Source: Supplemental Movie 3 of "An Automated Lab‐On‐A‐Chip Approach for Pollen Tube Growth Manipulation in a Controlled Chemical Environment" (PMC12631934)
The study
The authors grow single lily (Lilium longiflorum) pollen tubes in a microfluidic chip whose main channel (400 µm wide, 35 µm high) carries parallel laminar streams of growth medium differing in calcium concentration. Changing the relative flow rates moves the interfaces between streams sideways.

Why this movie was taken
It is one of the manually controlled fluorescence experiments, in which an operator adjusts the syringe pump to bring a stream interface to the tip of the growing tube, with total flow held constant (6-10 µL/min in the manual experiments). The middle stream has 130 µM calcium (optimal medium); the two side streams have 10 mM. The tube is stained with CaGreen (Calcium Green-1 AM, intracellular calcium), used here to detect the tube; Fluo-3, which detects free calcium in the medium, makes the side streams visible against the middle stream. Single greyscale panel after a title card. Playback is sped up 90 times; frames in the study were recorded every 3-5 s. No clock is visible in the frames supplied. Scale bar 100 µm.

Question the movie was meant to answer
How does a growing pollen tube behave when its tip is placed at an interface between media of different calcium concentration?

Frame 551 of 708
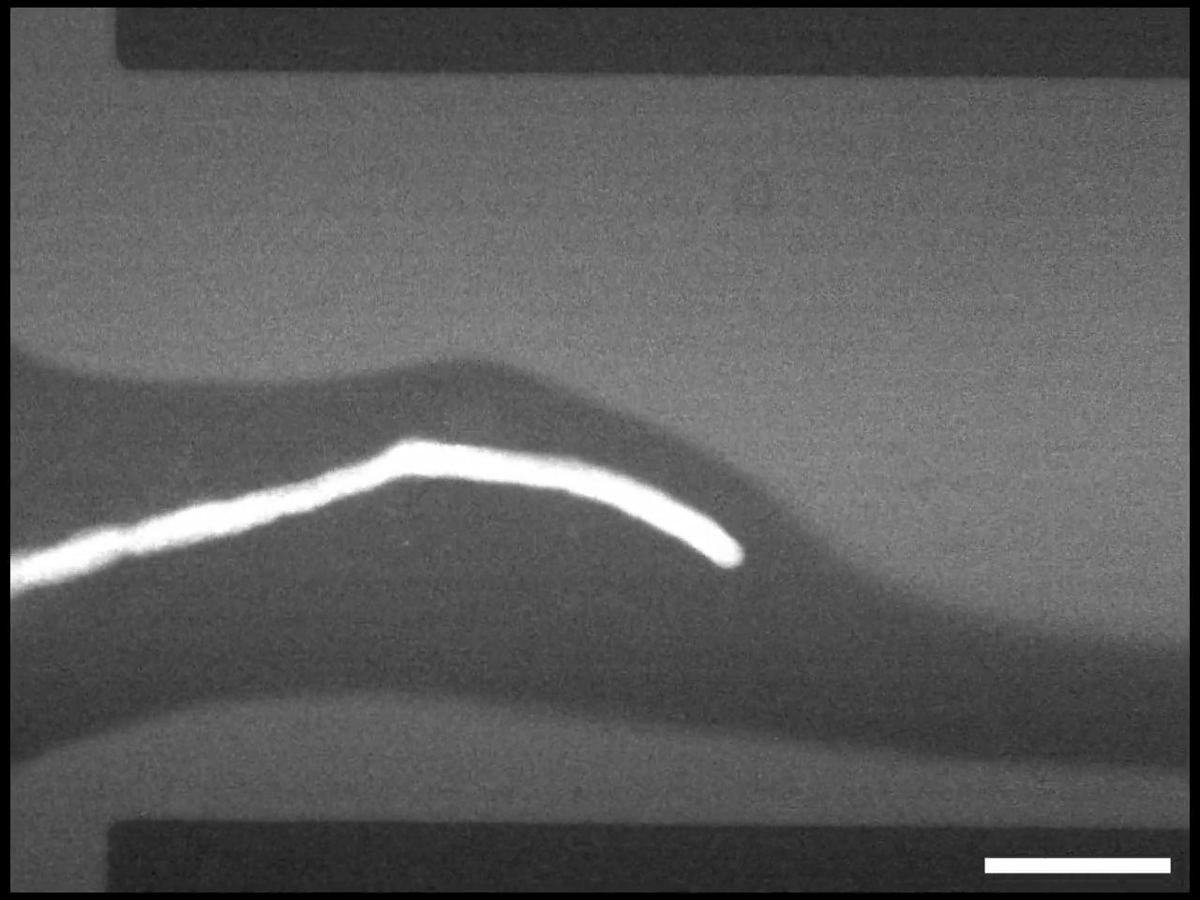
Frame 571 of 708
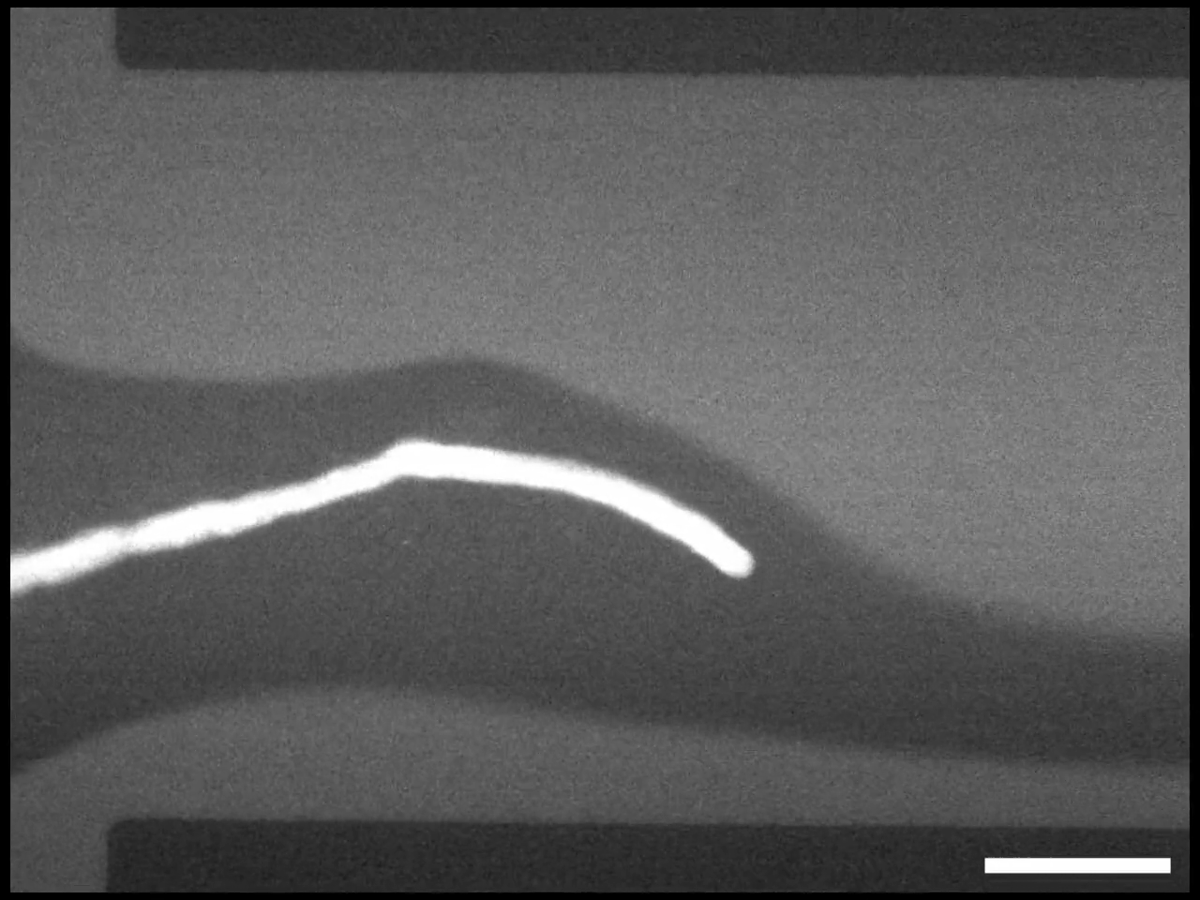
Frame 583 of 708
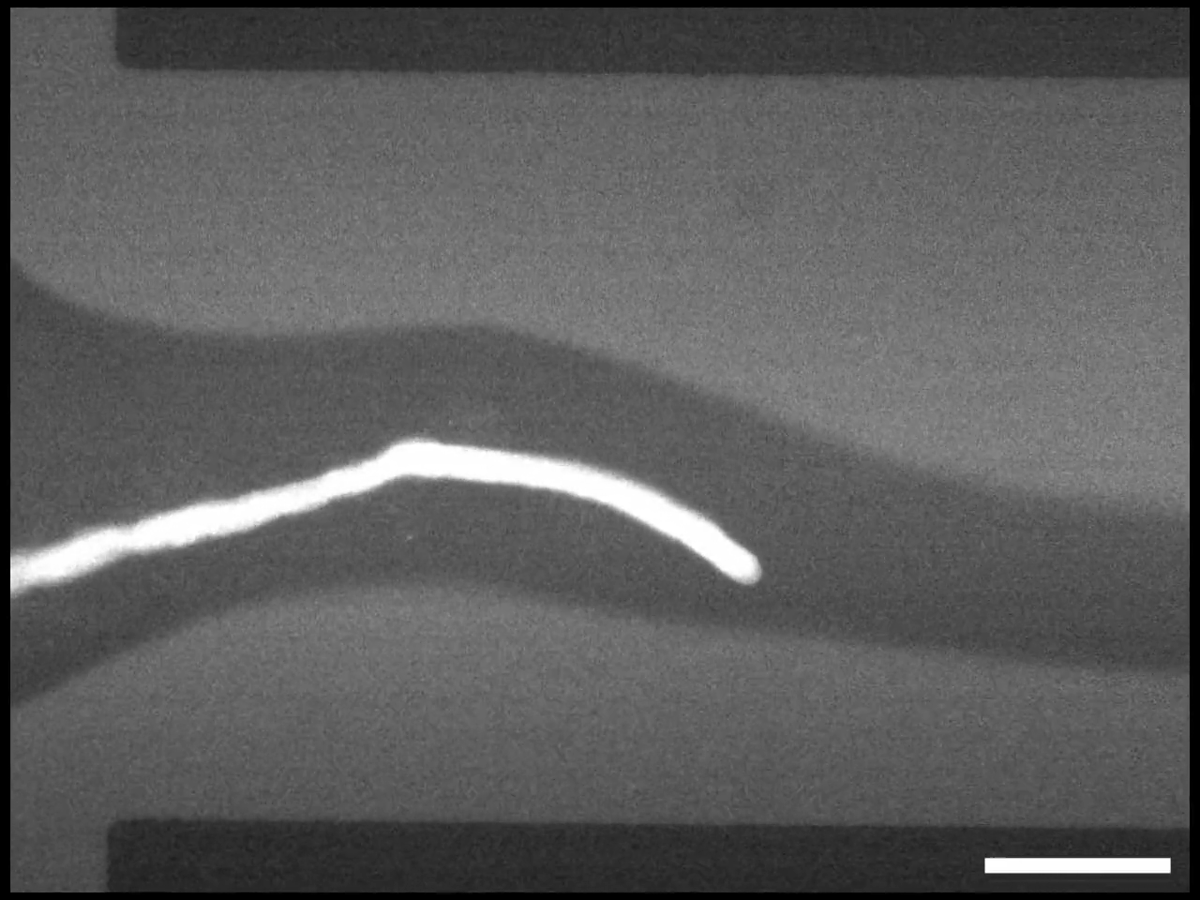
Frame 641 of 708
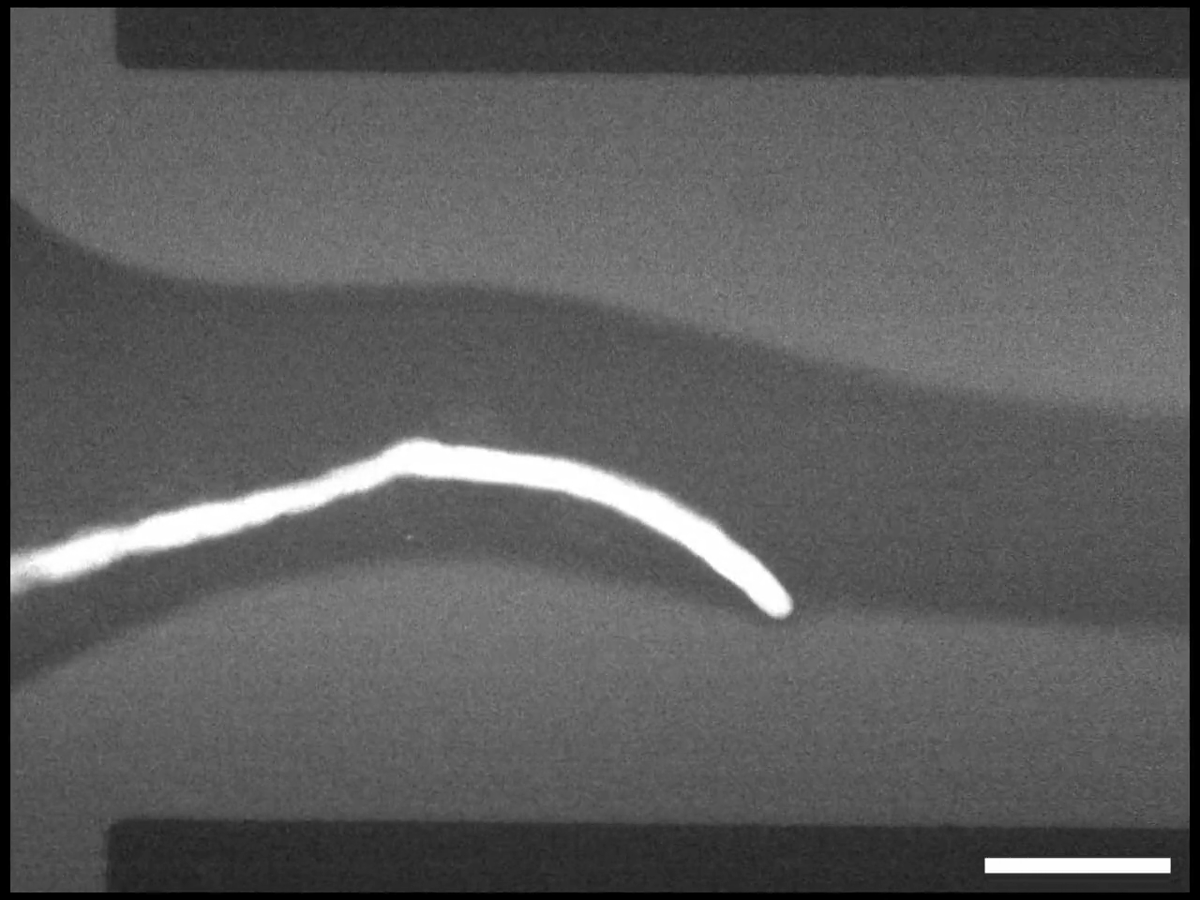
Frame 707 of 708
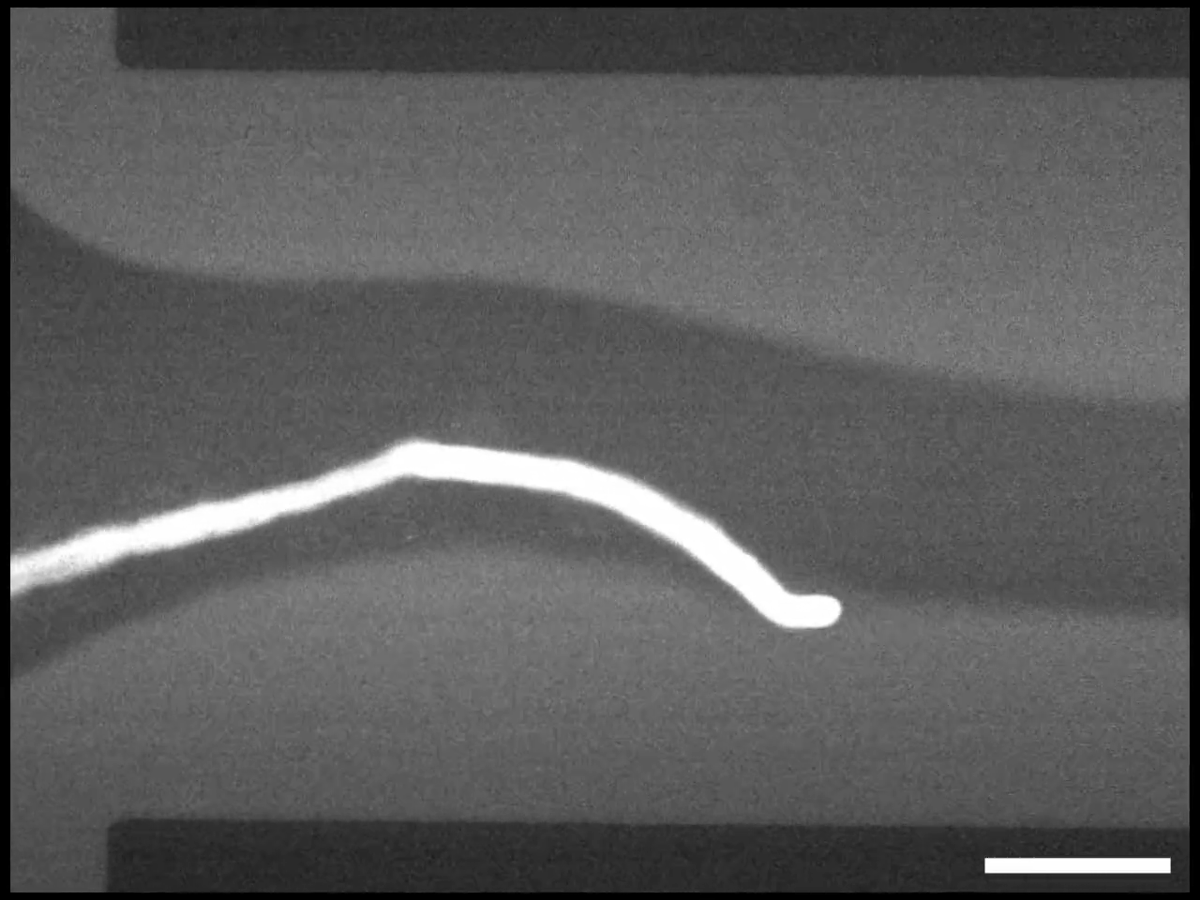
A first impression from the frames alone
Sharp turn soon after one-sided contact, with no visible loss of growth rate. Seen: the tip reaches the Fluo-3 boundary, rounds slightly, then emerges about 45° off its old axis while the older bend and curved shank stay still. Elongation continues at about the same pace. This turn is much sharper than the preceding gradual curve and, unlike the earlier kink, happens without a shank swing. Inference: the secretion zone may have relocated without a drop in total secretion, or the exposed flank's pectin stiffened. The new heading matches the local flow, so calcium is not isolated as the cause.

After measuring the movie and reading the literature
Pollen tube turns sharply and stops pulsing
In one filmed lily pollen tube, touching calcium-rich medium with one side of the tip was followed by a turn of about 45 degrees within roughly a minute at nearly the same average speed, and the tube's regular growth pulses faded at the same moment.

Two limits come first. This is one event in one tube, and the loss of growth pulses described below was seen in 0 of 5 other movies. No control separating calcium from ionic or osmotic change was found.

A pollen tube grows only at its dome, so it steers by changing which part of the dome expands. Late in this movie the operator moves the lower 10 mM stream towards a lily tube growing obliquely towards it. The first reader described a sharp turn on contact with no swing of the older tube and no visible loss of speed.

The pixels support the turn. New wall is laid down at 46-50° until frame 633, at 31° by 641 and about 6° by 655, roughly a minute and 10 µm of growth. The flank reaches the interface midpoint at about frame 640, so turning starts as the tip enters the diffuse edge. The shank hardly moves. Mean rate is 0.435 µm per frame before, 0.457 during and 0.391 after: no large loss, though a 10% dip remains possible. The tube then runs along the interface with its lower side 8-14 µm inside the calcium-rich medium; it does not leave it.

The steady average hides a change. From frame 190 the tip grows in pulses 17-19 frames apart, near 50-57 s if frames are 3 s. At contact the amplitude falls from 0.20 to 0.03 µm per frame, at two thresholds, without a matching stop in interface jitter. Against a calcium cause, similar quiet growth followed the first kink while the tip was about 47-81 µm from the interface. The apex also brightens as pulsing stops, so focus or saturation remain concerns. Movies 4 and 5 showed no lasting loss of a pulse, and movie 7 could not be tracked.

The turn is in the source paper: turn #3 of Fig. 2d, with its steep heading change plotted in Fig. S13d. The reader's worry about flow and dye is largely answered by 0 turns in 14 control tubes. Whether secretion moved or pectin stiffened cannot be told. I found no growth-rate or oscillation trace in the figures and passages examined.

The nearest paper opened, a 2014 model citing older experiments, already has higher calcium lowering pulse amplitude at a similar mean rate. Left as new is only the coincidence with one-sided contact and a turn.

Verdict: observation confirmed once, turn already reported, mechanism open, loss of pulsing a weak lead for the authors' unsaturated recordings.

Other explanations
1. Flow alignment or bending by the stream (0.15 for the turn). For: the new heading matches the interface slope within a few degrees, and the first kink also ended horizontal. Against: shank does not swing, contours show a new lobe rather than a rotated tip, the tube grew for minutes at 40-50° without aligning, and 0 of 14 controls turned.
2. Response to the operator's interface change at frames 571-603 rather than to contact (0.1). Against: about 30-60 frames pass before the turn, with heading still near 44-56°.
3. Ionic strength or osmotic step rather than calcium (0.15). Not excluded; needed control not found.
4. For the loss of pulse: any sharp kink quiets it, whatever the cause (0.3). For: quiet phase at 105-185 after the first kink. Against: no rhythm is measurable before that kink, so it may be pre-oscillatory growth.
5. For the loss of pulse: chance or spontaneous pause (0.2), given one event.
6. For the loss of pulse: imaging artefact (0.15). Against: same at two thresholds; shank and wall show no matching change; interface jitter continues. For: the apex brightens and its edge sharpens as the pulse stops, which could reflect focus or saturation.

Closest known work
Nearest paper opened apart from the source: PMC4127481 (passages), an integrative pollen tube model that cites Messerli and Robinson 2003 for raised medium calcium lowering growth oscillation amplitude; its 0.13 to 1.3 mM simulation keeps nearly the same mean rate. Same: calcium, lower amplitude, similar rate. Left as new: one-sided contact, 10 mM, and coincidence with a turn, in one tube.
PMC12631934 (source, opened): same tube, same turn, heading plotted; no growth-rate or oscillation trace found.
PMC5371762 (opened at passages): oscillating lily tubes; only reference entries matched, including Holdaway-Clarke 2003 on external calcium and growth oscillations. That paper and Messerli and Robinson 2003 were not read.
PMC6092427 (abstract opening only): lily pulse wavelength 6.3±1.7 µm and period 39.1±17.6 s; here 7-8 µm and about 50-57 s.
PMC9037660, PMC6404937, PMC5158026 (search openings only): pollen tube guidance devices; openings do not mention this effect.

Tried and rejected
Area growth rises from 9 to 15 µm² per frame at the turn; rejected as swelling because old shank width at fixed threshold also grows with brightness. Arc-length rate briefly rises to 0.50-0.52 µm/frame at 641-671; not used, because the geodesic path and brightening affect it at the bend. Integer-pixel front SD of 0.006 after the turn rejected as quantisation; subpixel edges used. CaGreen rise not interpreted because of saturation. Speed peaks near 290, 306, 456 and 498 are at least partly whole-tube shifts. Movie 7 trace rejected because the tracked path did not follow the tube; a first attempt ran out of memory. Movies 4 and 5 gave no clear pulse and do not support the loss of pulse. Tests still missing and not possible here with the call budget spent: tracking movies 6, 9, 10 and 11 for pulses, and a matched-ion control, which is not among the movies described.

